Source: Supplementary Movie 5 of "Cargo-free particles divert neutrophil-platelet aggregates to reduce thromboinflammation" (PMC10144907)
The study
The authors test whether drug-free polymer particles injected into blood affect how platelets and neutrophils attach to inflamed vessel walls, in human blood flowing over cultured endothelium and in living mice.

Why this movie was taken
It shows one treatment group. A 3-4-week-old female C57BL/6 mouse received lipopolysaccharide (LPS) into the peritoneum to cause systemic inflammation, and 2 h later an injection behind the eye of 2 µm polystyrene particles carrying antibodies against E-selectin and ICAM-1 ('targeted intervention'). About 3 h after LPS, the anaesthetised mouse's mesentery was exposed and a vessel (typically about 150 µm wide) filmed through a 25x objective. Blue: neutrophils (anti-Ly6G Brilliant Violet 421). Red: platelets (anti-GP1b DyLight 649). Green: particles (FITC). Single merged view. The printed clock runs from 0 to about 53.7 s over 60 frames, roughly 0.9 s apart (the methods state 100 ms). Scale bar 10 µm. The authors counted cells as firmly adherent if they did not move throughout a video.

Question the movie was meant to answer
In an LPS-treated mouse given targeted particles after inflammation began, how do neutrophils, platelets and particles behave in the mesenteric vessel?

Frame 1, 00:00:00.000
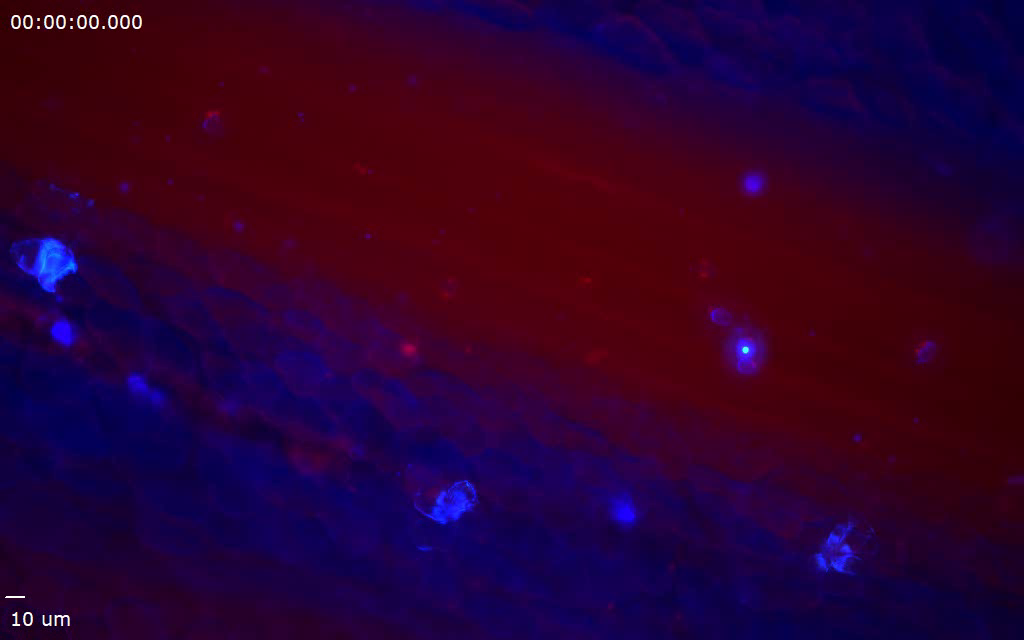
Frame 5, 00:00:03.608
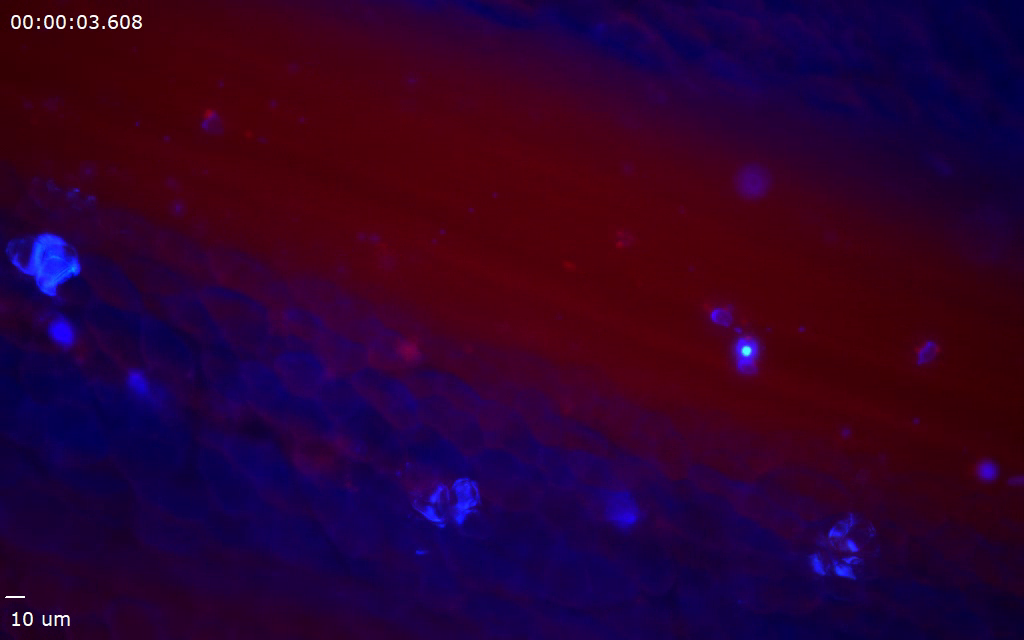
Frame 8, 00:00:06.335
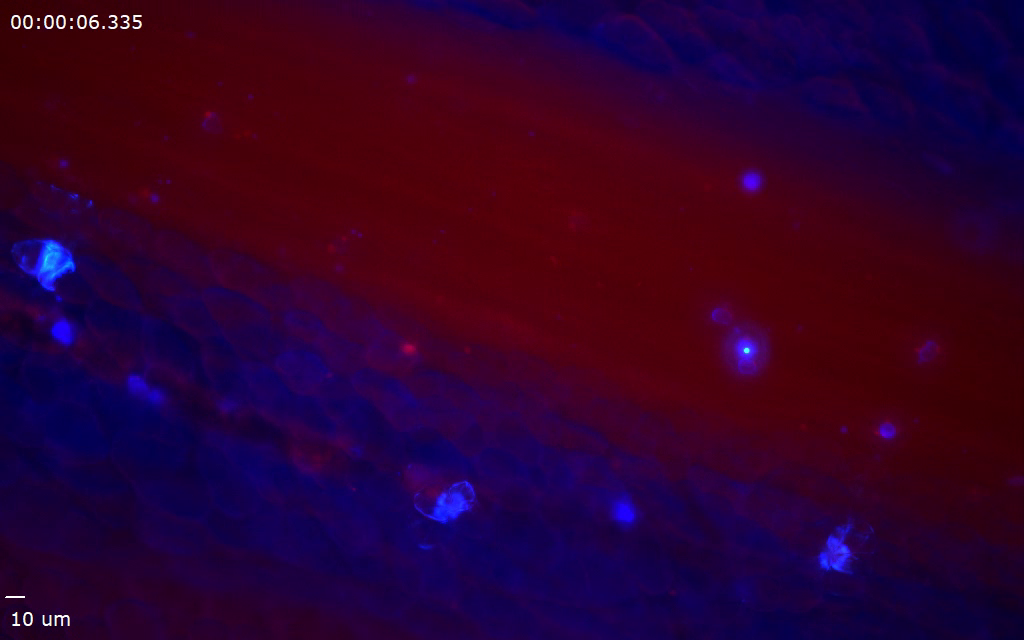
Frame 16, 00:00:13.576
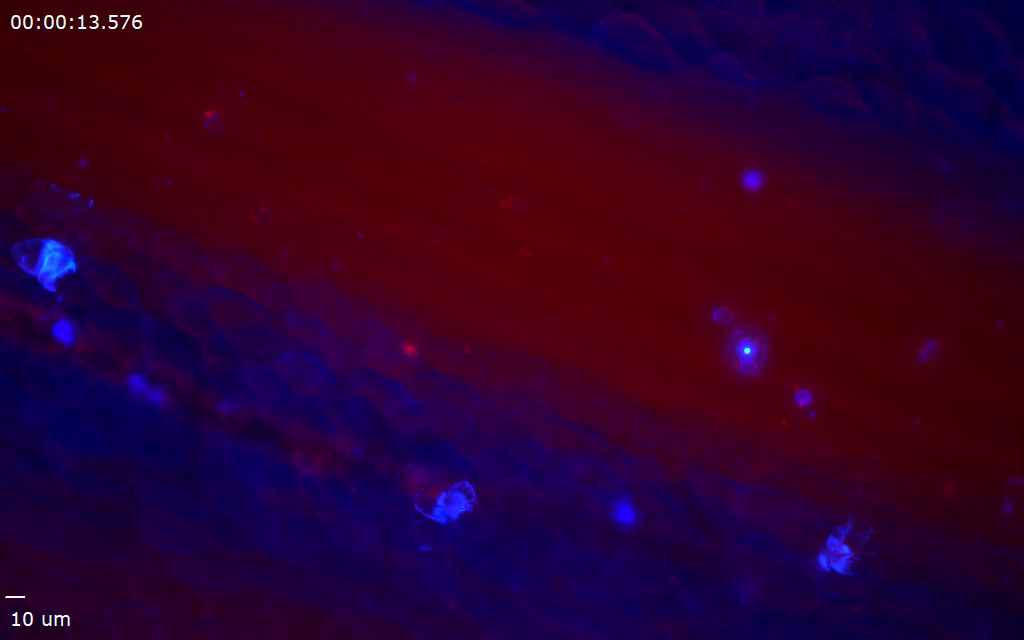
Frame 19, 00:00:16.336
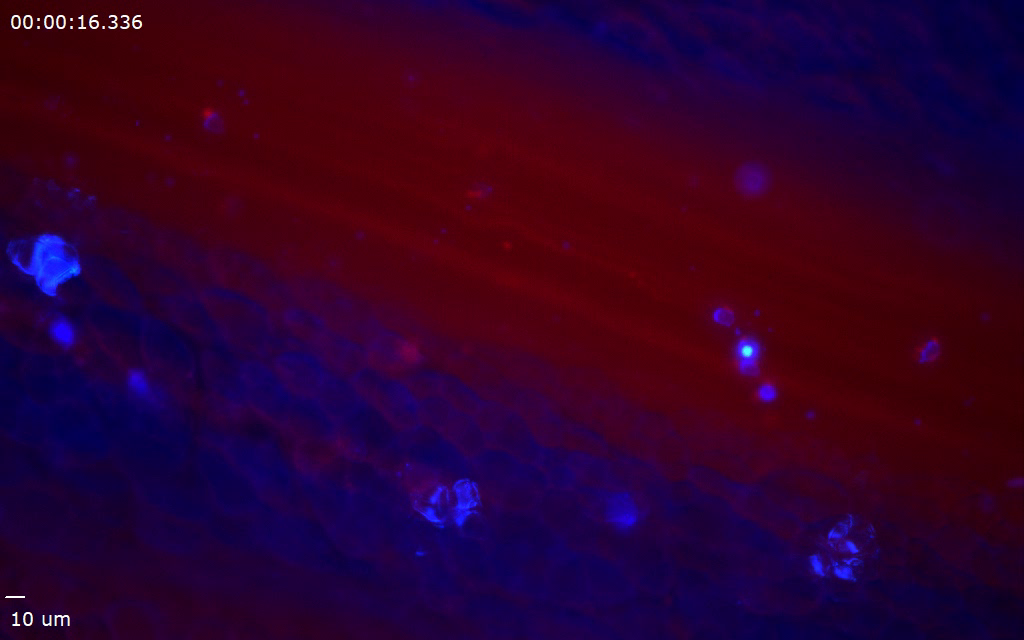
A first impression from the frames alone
A population of sub-cellular, probably Ly6G-positive bodies creeps on or sticks to the wall. Several small bodies, about 3–5 µm and too small for whole neutrophils, creep downstream at several µm/s in the first 20 s. At least one tiny spot keeps its place from about 9 s to the end, and another creeps near the particle-bearing cell. They are fainter than whole neutrophils. It is known that neutrophils can shed membrane fragments and vesicles under flow. I infer that these may be neutrophil-derived fragments that keep enough adhesion molecules to roll, or Ly6G transferred to platelets. They could carry selectin ligands and compete for the wall, yet a count of whole cells would miss them.

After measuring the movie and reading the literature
Small neutrophil-labelled dots stick and creep on vessels
Besides whole neutrophils, this inflamed mouse vessel shows about 26 dots per frame, roughly 2 µm across, that carry the neutrophil label but mostly no platelet label; most stay put and a few creep with the flow, and they are probably, but not provably, pieces shed by neutrophils.

What is missing comes first. No control here proves that the dots are neutrophil pieces: there is no isotype control, no raw channel, no second marker, and no shedding event was caught. The origin is an inference.

The dots themselves are real. The blue channel shows about 26 compact dots per frame, near 476/mm2 of lumen. Their fitted width is about 2.3 µm, including blur, and their signal is about a quarter of that of the larger tracked objects. When focus drifts around frames 25-30 they fade, and 4 of 4 stationary dots checked return at the same pixel. Most hold still: 45 of 50 small tracks move at 0.5 µm/s or less. In a looser selection of 21 travelling tracks, 19 head the way whole neutrophils roll and only 2 reach several µm/s, one of which may be a whole cell. The spot said to be fixed from 9 s is probably a creeping body that nearly stopped later; it is compact but as bright as the larger objects.

The dots recur in 3 of 3 LPS movies with neutrophils: 467/mm2 without any particles, 372/mm2 and 96/mm2 with untargeted particles. The median is zero in 1 non-LPS vessel crowded with labelled neutrophils and in 1 neutrophil-depleted vessel. Planted dots of ordinary brightness were recovered 198/200 and 200/200 there by the first detection step, but faint ones only 164/200 and 7/200, so the depleted vessel excludes only the brighter dots.

Equal density without particles makes dim beads very unlikely. Platelets are an unlikely but not excluded source: over 90% of dots have no red partner, yet the association exceeds chance in three of four LPS movies (9 v 3%, 8 v 1%, 5 v 2%; 2 v 2% in Movie 3). Antibody aggregates on activated endothelium remain the main rival. A tailed neutrophil and beaded material beside a cell fit shedding. I put neutrophil-derived fragments at about 70%. Competition for wall sites was not tested.

In the passages, Fig. 4 and Fig. 6 that I read, the source paper does not mention such bodies; supplementary figure images were not opened. The idea is known: Ly6G-positive microparticles were reported in cremaster vessels of endotoxemic mice, and none adhered in healthy ones. Broken neutrophil tethers are also known to leave pieces that round up. What is left is a mesenteric, 3 h, platelet-co-labelled case with slow creeping by a few. A practical caution is inferred: a spot counter without a size limit could count such dots as cells.

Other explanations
1. Antibody aggregates or immune complexes of BV421 anti-Ly6G on activated endothelium: about 15%. For: no isotype control; could be LPS-dependent; the depleting anti-Ly6G in Movie 6 could also mask or clear label. Against: absent in Movie 2, where labelled neutrophils are plentiful. Creeping and varied size do not decide it.
2. Ly6G on platelets (transfer), bleed-through or autofluorescence: about 8%. For: platelet-like size; red association exceeds chance in Movies 1, 4 and 5 (9 v 3%, 8 v 1%, 5 v 2%), though not in Movie 3 (2 v 2%). Against: over 90% of dots have no red partner, and red platelets in the same frames are not blue.
3. Whole neutrophils, out of focus, at the edge, or small: about 5% for the population, much likelier for the few brightest or 3.5-4 µm bodies. Against: dots dim on defocus (4 of 4) and are narrower than the 2 cells profiled.
4. Dim blue-fluorescing polystyrene particles: about 2%. For: 2 µm, wall-targeted. Against: no green, and equally dense in particle-free Movie 1 (467 v 476/mm2).
5. Noise or compression: about 0.

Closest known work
Nearest: PMC11031483 (opened by passages), Immunol Res 2023. Intravital microscopy of cremaster vessels 8 h after LPS with Ly6G clone 1A8 (PE or BV421): putative neutrophil-derived Ly6G+ microparticles of various sizes, none adhering to endothelium in healthy mice; release imaged but not shown. Same: marker, LPS, vessel wall, absence without LPS. Left as new here: mesentery at 3 h, platelet co-label, tracked slow creeping, density, particle-free and neutrophil-depleted comparisons.
PMC8230032 (opened by passages): review of neutrophil tethers; cites Marki et al. J Exp Med 2021 (not opened): broken tethers of rolling neutrophils leave elongated pieces that recoil to spheres in about 4 h. Differs: bodies here are already compact at 3 h.
PMC5116072 (opened by passages): platelet GPIb induces neutrophil vesicles taken up by platelets. Differs: most bodies here have no platelet.
PMC10431918 (opened by passages): uropod detachment in extravasating neutrophils; not the same.
PMC6954269 (abstract only): neutrophil microvesicles accumulate in disturbed-flow artery regions.

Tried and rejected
First detector picked up tissue and block artefacts and was replaced. Dim-particle reading made unlikely by Movie 1. Defocused-cell reading made unlikely for the population by focus traces and profiles, but kept for the brightest movers. Fragments laid down by passing cells: looked for by eye, none seen, not counted formally. Density across treatments not ranked: one vessel each, different focus and display scaling. A check failed (missing module). Movies 7, 8 and 9 not opened. No calls left for the planted-dot test on the size-tested counter.

